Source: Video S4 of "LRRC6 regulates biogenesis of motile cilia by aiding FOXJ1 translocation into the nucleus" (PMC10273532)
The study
The authors made Lrrc6 knockout mice and use imaging, proteomics, transcriptomics and cultured organoids to ask what LRRC6, a cytoplasmic protein previously linked to dynein arm assembly, does in multiciliated cells.

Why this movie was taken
Basal stem cells isolated from mouse trachea at about postnatal day 14 were grown in Matrigel and differentiated into organoids with multiciliated cells. This movie shows a basal cell organoid from a Lrrc6-/- mouse; a companion movie shows a wild-type one. The organoids, still in Matrigel, were filmed on an Axio Observer A1 microscope. It is a single greyscale panel that looks like transmitted light, with no fluorescent marker described. The methods give acquisition at 100 frames per second, but the file's playback speed relative to real time is not stated and many frames are repeats. No clock, scale bar or label is printed. The black side bands are not part of the image.

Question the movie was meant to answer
Is there any ciliary movement in an organoid of this genotype, and if so, where and of what kind?

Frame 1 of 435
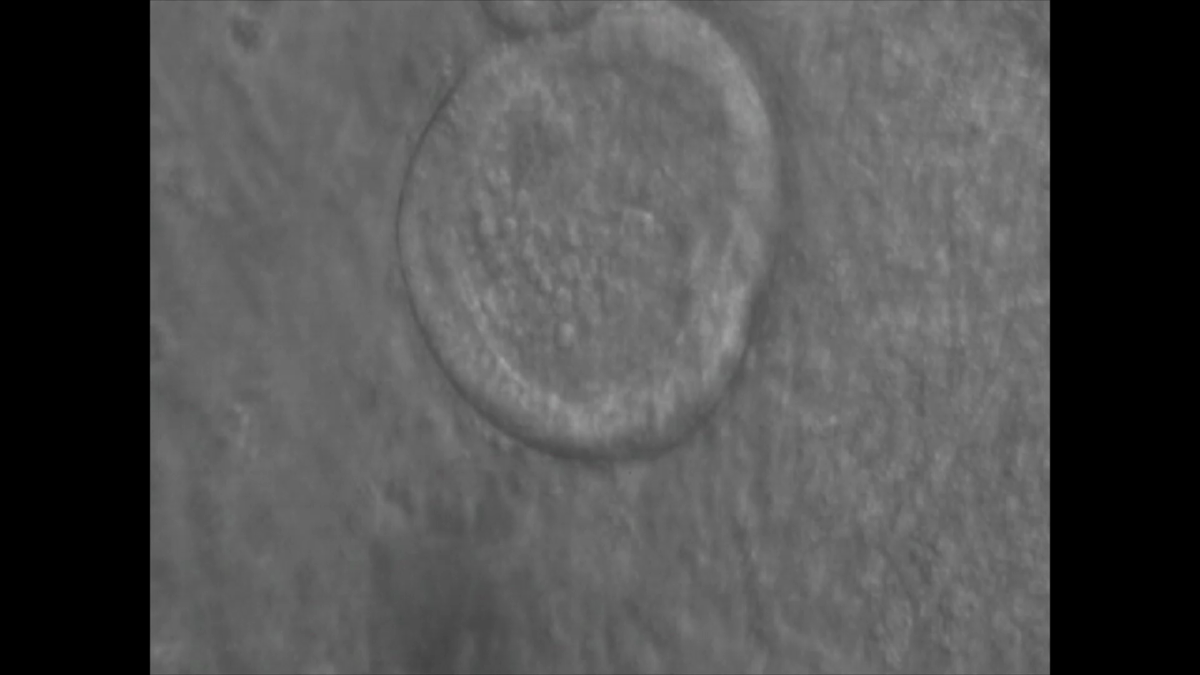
The mouse airway basal cells have built a hollow epithelial cyst in Matrigel: a smooth outer boundary, a continuous wall of cells, and an enclosed lumen, with another rounded structure, probably a second organoid, pressed against one end. In airway organoids of this type the basal side faces the gel and the apical side faces inward, so any multiciliated cells should project their cilia into the lumen. Normally, axonemal dynein arms use ATP to slide neighbouring microtubule doublets, and the axoneme's restraints turn that sliding into bending; many cilia beating several to tens of times per second stir the luminal fluid. LRRC6 works earlier, in the cytoplasm, where it is thought to help preassemble dynein arms before they enter the cilium. The knockout therefore tests whether cilia formed without it can still beat.

The epithelium looks intact, with a sharp inner edge along part of the wall that is probably the apical border, perhaps with cilia, though none can be resolved individually. Rounded granules in the lumen, possibly mucus, shed material or the apical surfaces of cells seen face-on, could serve as tracers of flow if they float free. One frame cannot show beating; the test is whether the apical border flickers or the granules swirl.

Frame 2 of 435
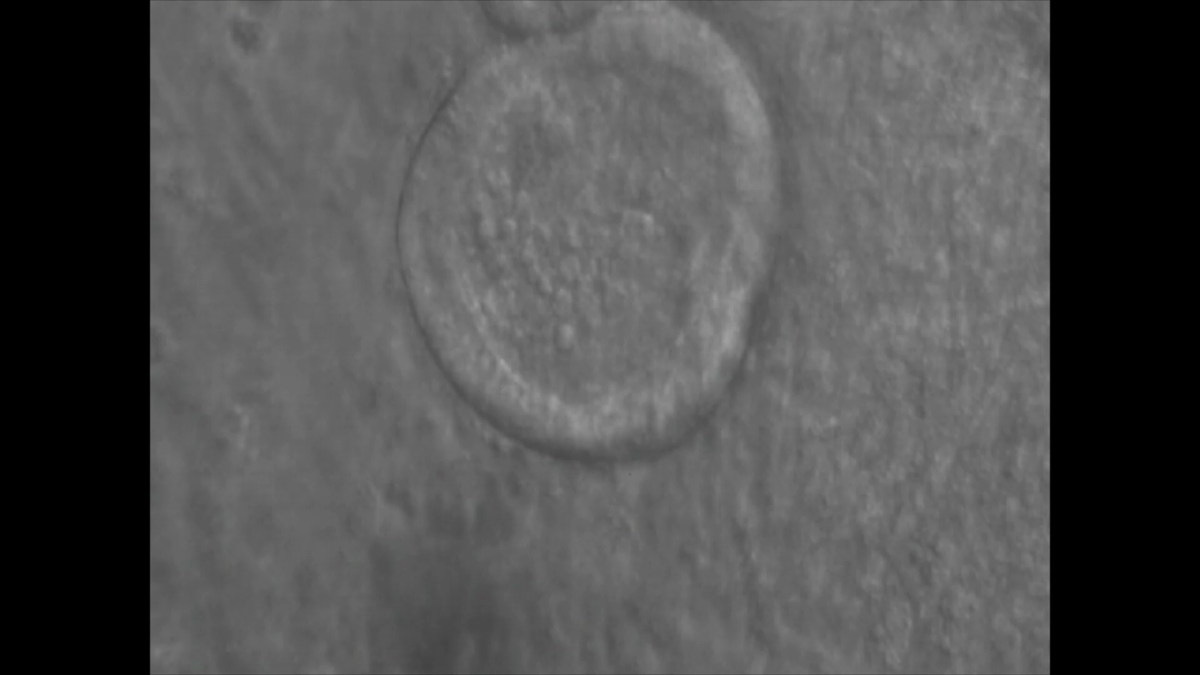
The organoid shows no detectable movement over this one-frame step: the apical border keeps its outline, and each granule in the lumen holds its position relative to its neighbours and to the wall. The slight differences in texture also occur in the cell-free gel, so they cannot be credited to cilia.

This is consistent with cilia that lack working dynein arms, but it is weak evidence so far. If the step is a true 10 ms, a healthy airway cilium beating at 10–20 Hz would complete only a tenth to a fifth of its cycle, and drifting material would barely shift; if the frame is a repeat, no time has passed at all. Stillness would also be expected if few multiciliated cells had formed here, or if their cilia lay out of focus. Sustained stillness across many distinct frames would be more telling.

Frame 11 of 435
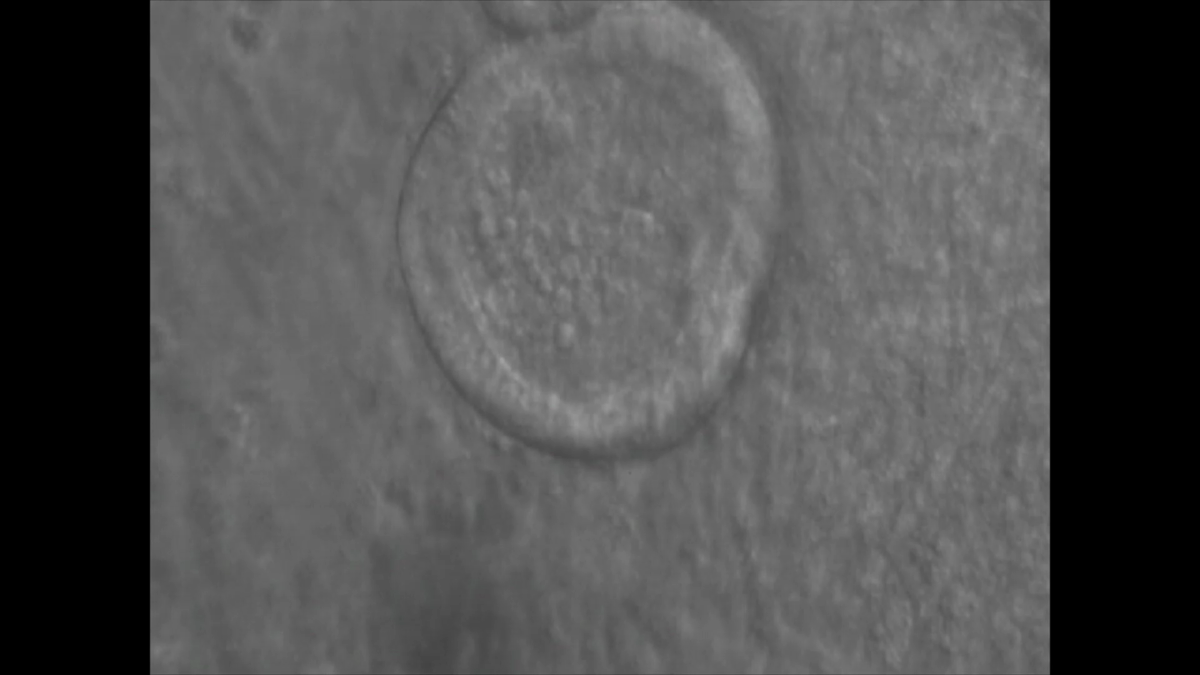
The organoid still shows no sign of ciliary activity, but this interval adds almost no evidence about it. Most of its frames repeat one picture, and the only clear change, at the end, is a tiny step that the wall, the luminal granules and the cell-free gel make together. Cilia beating inside a closed cyst should move the apical border or the luminal contents relative to the wall, so a step shared with the gel is not ciliary. The apical border keeps its outline, and the granules, including the large one near the end of the lumen away from the neighbouring organoid, keep the same spacing.

The interval therefore cannot be counted as the 90 ms, or one or two beats at 10–20 Hz, that nine distinct exposures would have given. Later distinct frames matter more: a beating cilium can return to the same posture, but free material carried by directional flow should accumulate displacement. Granules held in thick mucus, or cell surfaces seen face-on, would stay put anyway. Failed dynein assembly remains a plausible cause, but is not shown here.

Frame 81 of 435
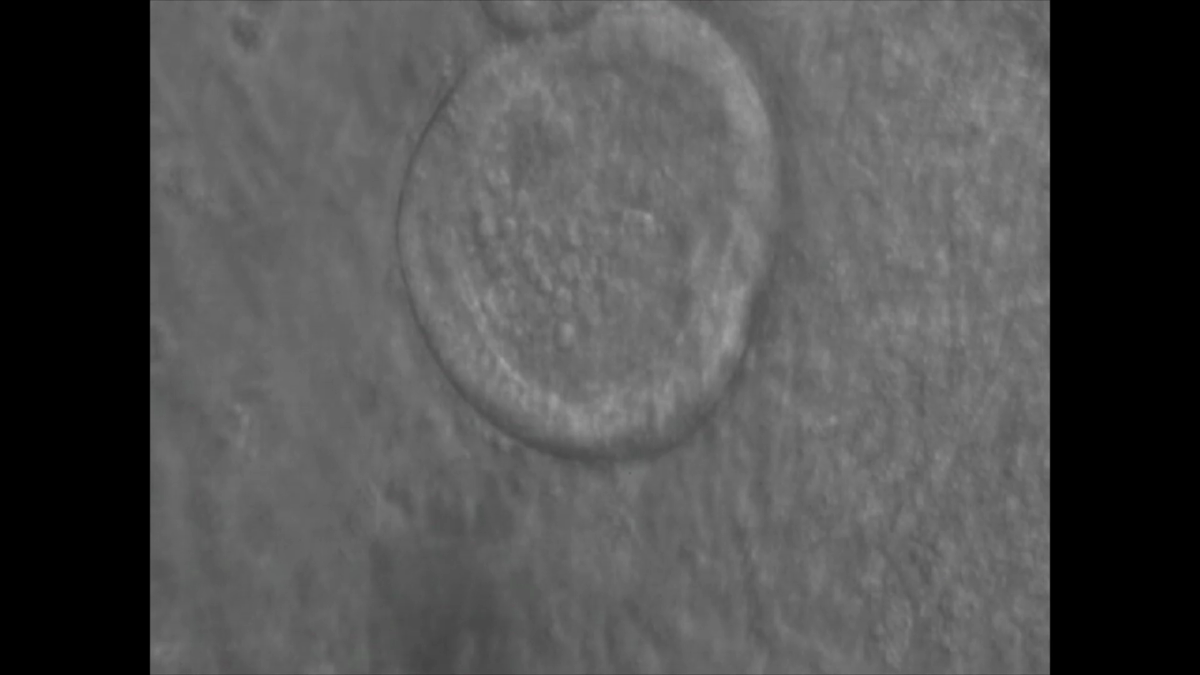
The organoid shows no beating, local twitching or luminal stirring that I can detect. The apical border keeps its contour, and the large granule, the angular body deeper in the lumen and the granule cluster between them keep the same arrangement. The whole field, gel included, makes a small step up and down about every six frames, so this regular ripple is not a beat.

Once that shared step is allowed for, the luminal granules begin to shift very slightly against the wall, by nearly twice the residual seen in the wall and gel but well under a thousandth of the organoid's width. The shifts share no direction. That suggests loose or softly held material jittering in place, not flow.

If these 70 steps were all distinct 10 ms exposures, they would span about 0.7 s, time for 7–14 beats at 10–20 Hz; repeats could shorten that. Vigorous directional flow should by now have displaced free material. The stillness of the border fits cilia left without working dynein arms, probably because their preassembly failed without LRRC6. However, no individual cilia are resolved, so sparse or out-of-focus multiciliated cells remain possible.

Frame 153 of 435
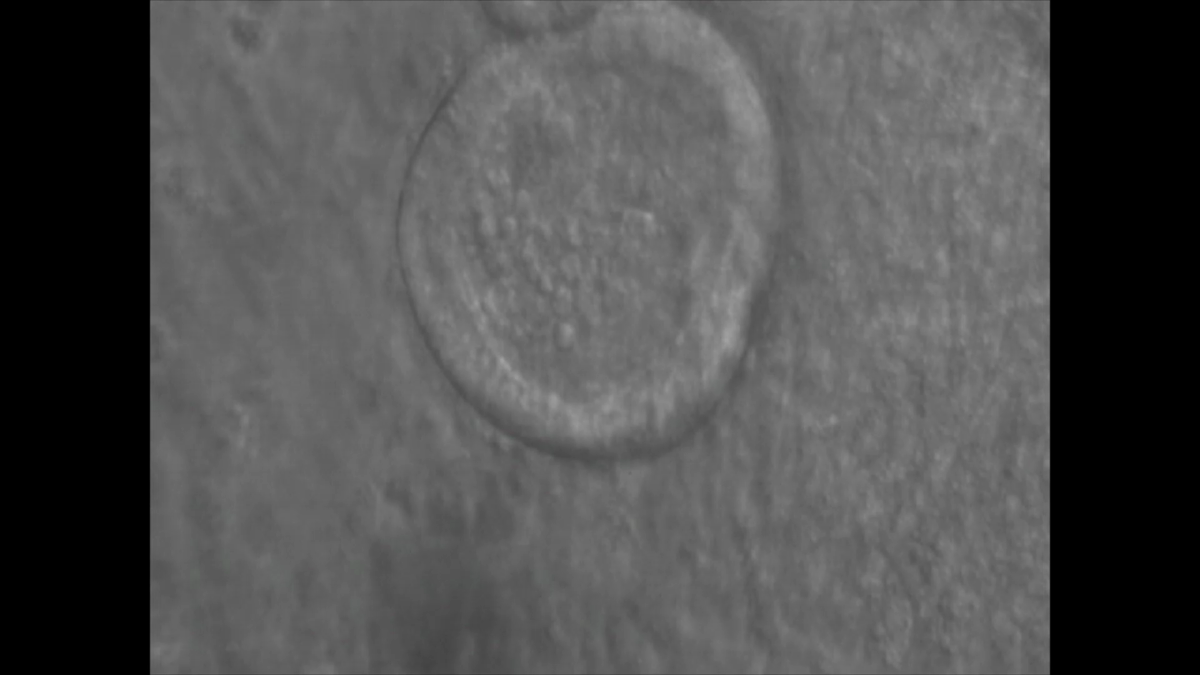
The organoid's apical border and wall do not visibly change, but the material inside its lumen is not perfectly still. The large granule, the angular body and the cluster between them keep the same arrangement by eye; measured against the wall, luminal features shift by about two to three times the residual in the wall and gel. These shifts remain below a thousandth of the organoid's width for most features and point in mixed directions, so they are not the swirl that coordinated cilia would drive.

The likeliest cause is thermal jitter of granules in viscous or mucus-filled fluid, which needs no dynein. If the granules instead lie inside cells seen face-on, they could be organelles moving within the cytoplasm, and very weak stirring would be hard to exclude from this alone. The record could now span about 1.5 s since the start if frames are distinct 10 ms exposures, so a brief pause in otherwise active cilia is a less likely explanation. The quiet apical border and the absence of flow fit cilia without working dynein arms, though they cannot show which step of arm assembly failed.

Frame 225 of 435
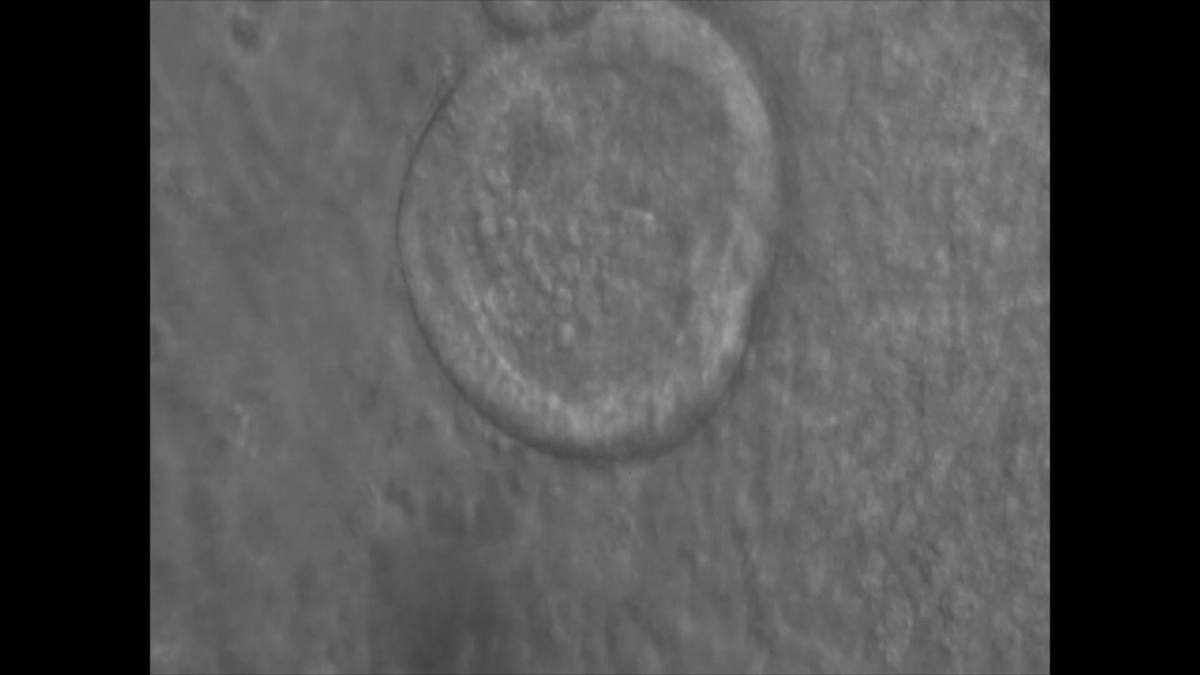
The organoid still shows no ciliary beating or luminal stirring. The apical border keeps its contour, and the large granule, the angular body and the cluster between them hold the same arrangement. The slight jitter of the luminal contents continues in mixed directions and remains confined to the lumen; the wall and gel do not share it, and it shows no beat cycle.

If all frames were distinct 10 ms exposures, about 2.2 s would have passed since the start, though repeats make the true time shorter. I also see no local twitching. In other work, losing only some dynein arms can leave weak or stiff beating, whereas losing both outer and inner arms usually leaves cilia immotile. Human cells with an LRRC6 mutation lacked both arms and showed no ciliary motion, although partial silencing of the gene only slowed the beat (PMC3602302). The stillness here fits the more severe defect better, but subtle twitching could be missed because single cilia are not resolved, and the movie does not show that this organoid formed cilia at all.

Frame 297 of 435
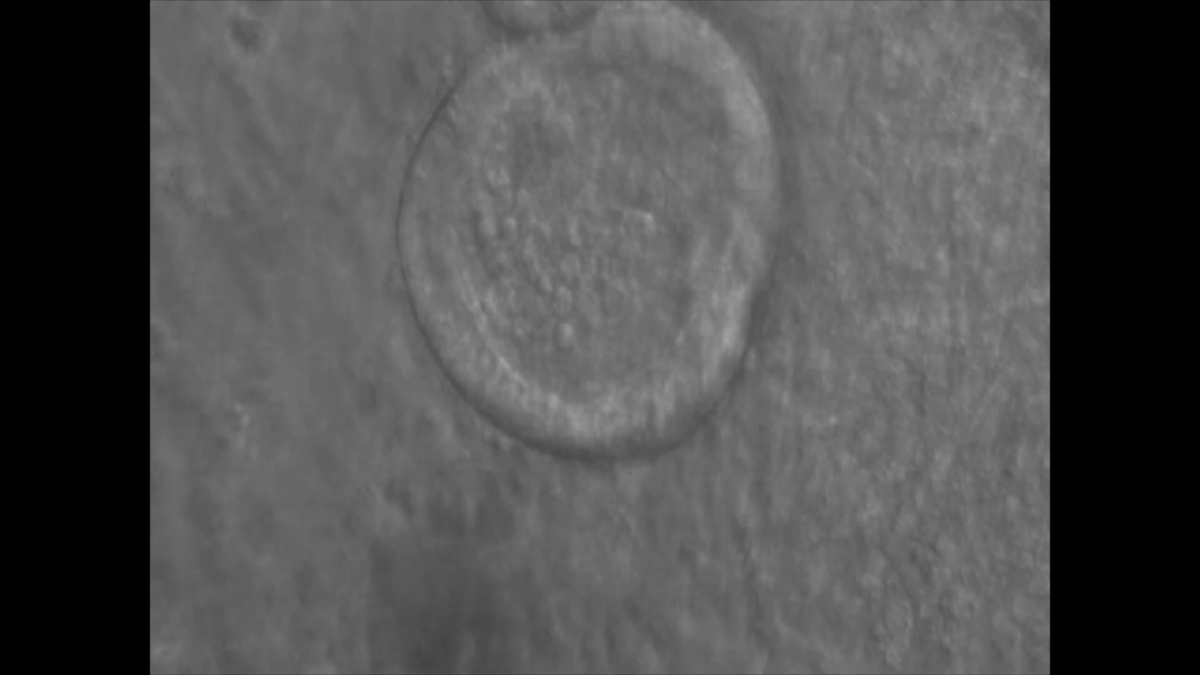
The organoid still shows no ciliary beating, twitching or luminal stirring. The apical border, the large granule, the angular body and the cluster between them keep the same arrangement, and no part of the wall shows a repeating displacement of its own. Only the fine, directionless jitter inside the lumen continues. If frames are distinct 10 ms exposures, about 3 s have passed since the start.

The epithelium meanwhile keeps a smooth wall around an open lumen. In other epithelial cysts, polarity, cell junctions and ion-driven fluid secretion make and hold a lumen, with no need for beating cilia; in human nasal organoids, lumen size tracks CFTR function (PMC7349680). An intact cyst without flow therefore fits a defect confined to motility, as expected if dynein arms fail to preassemble without LRRC6. It does not show that multiciliated cells formed. Airway organoids from a patient with LRRC6 mutations did form cilia facing the lumen, with defective dynein arms and no motion (PMC8647008), so immotile cilia are plausible here, but staining would be needed to separate them from missing ones.

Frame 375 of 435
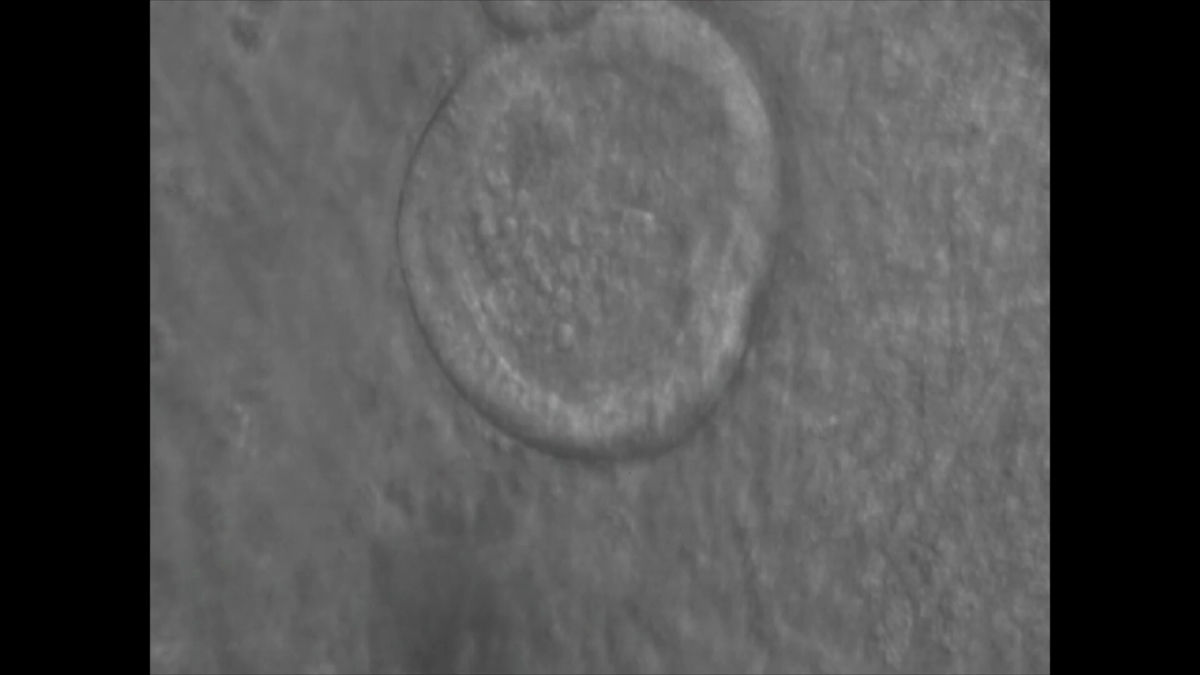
The organoid did not visibly change: I still find no ciliary beating, twitching or luminal stirring anywhere along the wall in view. The apical border keeps its contour, and the large granule, the angular body and the cluster between them hold the same arrangement. The luminal contents go on jittering by about twice the residual of the wall and gel, with no common direction or beat cycle. If frames are distinct 10 ms exposures, about 3.7 s have passed since the start.

One alternative not yet considered is energy: dynein needs ATP, so dying or ATP-depleted cells would also have still cilia, even with their arms in place. The smooth, unbroken wall and open lumen argue against gross cell death, but they do not measure ATP. The luminal jitter does not settle it either, because thermal motion continues in dead material. Failed dynein preassembly without LRRC6 remains the likelier explanation given the genotype; seeing dynein arms missing from the axonemes of these cells would separate it from both energy failure and absent cilia.

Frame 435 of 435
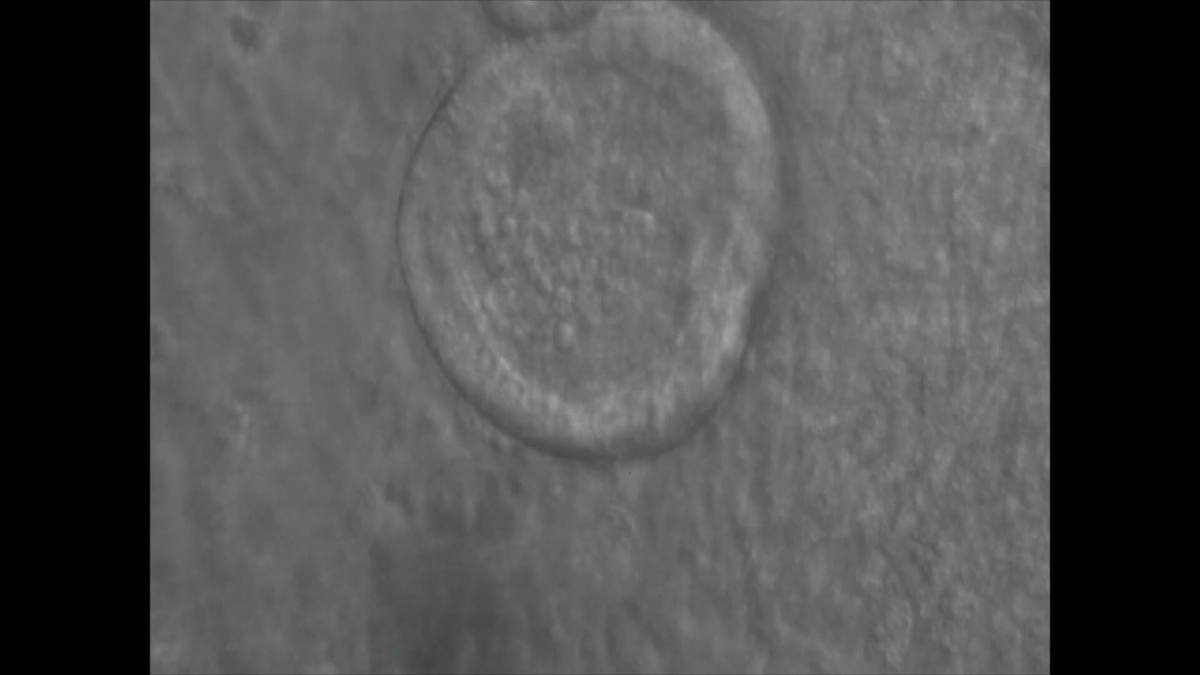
The organoid ends the recording with no detectable ciliary beating, twitching or luminal flow. The apical border holds its contour, and the large granule, the angular body and the cluster between them keep their arrangement. The luminal contents are still jittering slightly in mixed directions. Over the record these small shifts have added up like a random walk, typically to about a thousandth of the organoid's width, while the wall and gel have stayed put. The contents are therefore at least partly mobile, and no steady current has carried them away.

The whole movie covers about 4.3 s if every frame is a distinct 10 ms exposure, which at 10–20 Hz would allow roughly 40–85 beats, but the true timing is not known. For this organoid, then, the answer is no visible ciliary movement anywhere in the focal plane. The likeliest reading is that, without LRRC6, dynein arms are not assembled or delivered, so the axonemes cannot slide their doublets. Missing or out-of-focus cilia would look the same. In an airway, such immotile cilia would fail to clear mucus, as in human primary ciliary dyskinesia; a closed cyst can show only the lack of stirring.

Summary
Basal cells from a Lrrc6-/- trachea have built a hollow cyst with a continuous wall and a granule-filled lumen. In such cysts, multiciliated cells normally face inward and stir the lumen: dynein arms use ATP to slide microtubule doublets, and the axoneme turns sliding into bending. LRRC6 is thought to help preassemble those arms in the cytoplasm.

From frame 1 to frame 435 the wall and apical border hold their places, with no detectable beating or flow. The faint regular ripple in the kymograph is a step of the whole field, gel included, about every six frames; it also appears in the wild-type file, so it is not ciliary. Beneath it, only the luminal contents move: they jitter in mixed directions, typically by about a thousandth of the organoid's width over the movie. If every frame is a separate 10 ms exposure, the record covers about 4.3 s, or 40–85 beats at 10–20 Hz, but most of the first ten frames repeat one picture and the true timing is unknown. The stillness fits cilia without working dynein arms, but the movie shows neither cilia nor dynein.

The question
I see no ciliary movement in this Lrrc6-/- organoid: no coordinated beating, no convincing local twitching and no luminal flow. The companion wild-type organoid shows that beating can be recorded this way: discrete patches across the epithelium flicker from frame to frame, several with a period of three to four frames. The knockout has no such patch. Flicker like that of a strong wild-type patch, added to this movie at a tenth of its strength, would have stood out.

The movie answers for vigorous beating in the focal plane of one organoid. It cannot exclude very weak twitching, and it cannot separate immotile cilia from missing or out-of-focus ones; focus and contrast also differ between the two organoids. Airway organoids from a patient with LRRC6 mutations had cilia with defective dynein arms, no motion and no mucus swirl (PMC8647008), which favours immotile cilia here. Attributing the stillness to lost LRRC6 still needs more organoids and cilia staining.

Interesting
1. The luminal contents jitter while the wall and gel do not. Their displacements build up over time like a random walk, and neighbours move partly together, but there is little shared drift. I am confident of the jitter and not of its cause: thermal motion in viscous fluid or mucus is likeliest, with organelles inside cells seen face-on, or very weak ciliary stirring, as alternatives. Stain mucins and membranes, track injected beads, and compare before and after ATP depletion and fixation.

2. The organoid keeps an open lumen and an unbroken wall without visible beating, so lumen upkeep probably relies on junctions and ion-driven secretion. My confidence is moderate, because cell polarity and lumen growth were not seen. Compare lumen size between genotypes over days, with and without a CFTR inhibitor, and stain ZO-1.

3. In the wild type, flicker comes from separate patches, probably individual multiciliated cells or small groups, rather than from the whole wall. A knockout organoid could therefore look still in one plane if it had few such cells. My confidence in the patches is high, and in their cell identity moderate. Film several planes per organoid, then stain acetylated tubulin and dynein arms in the same organoids.

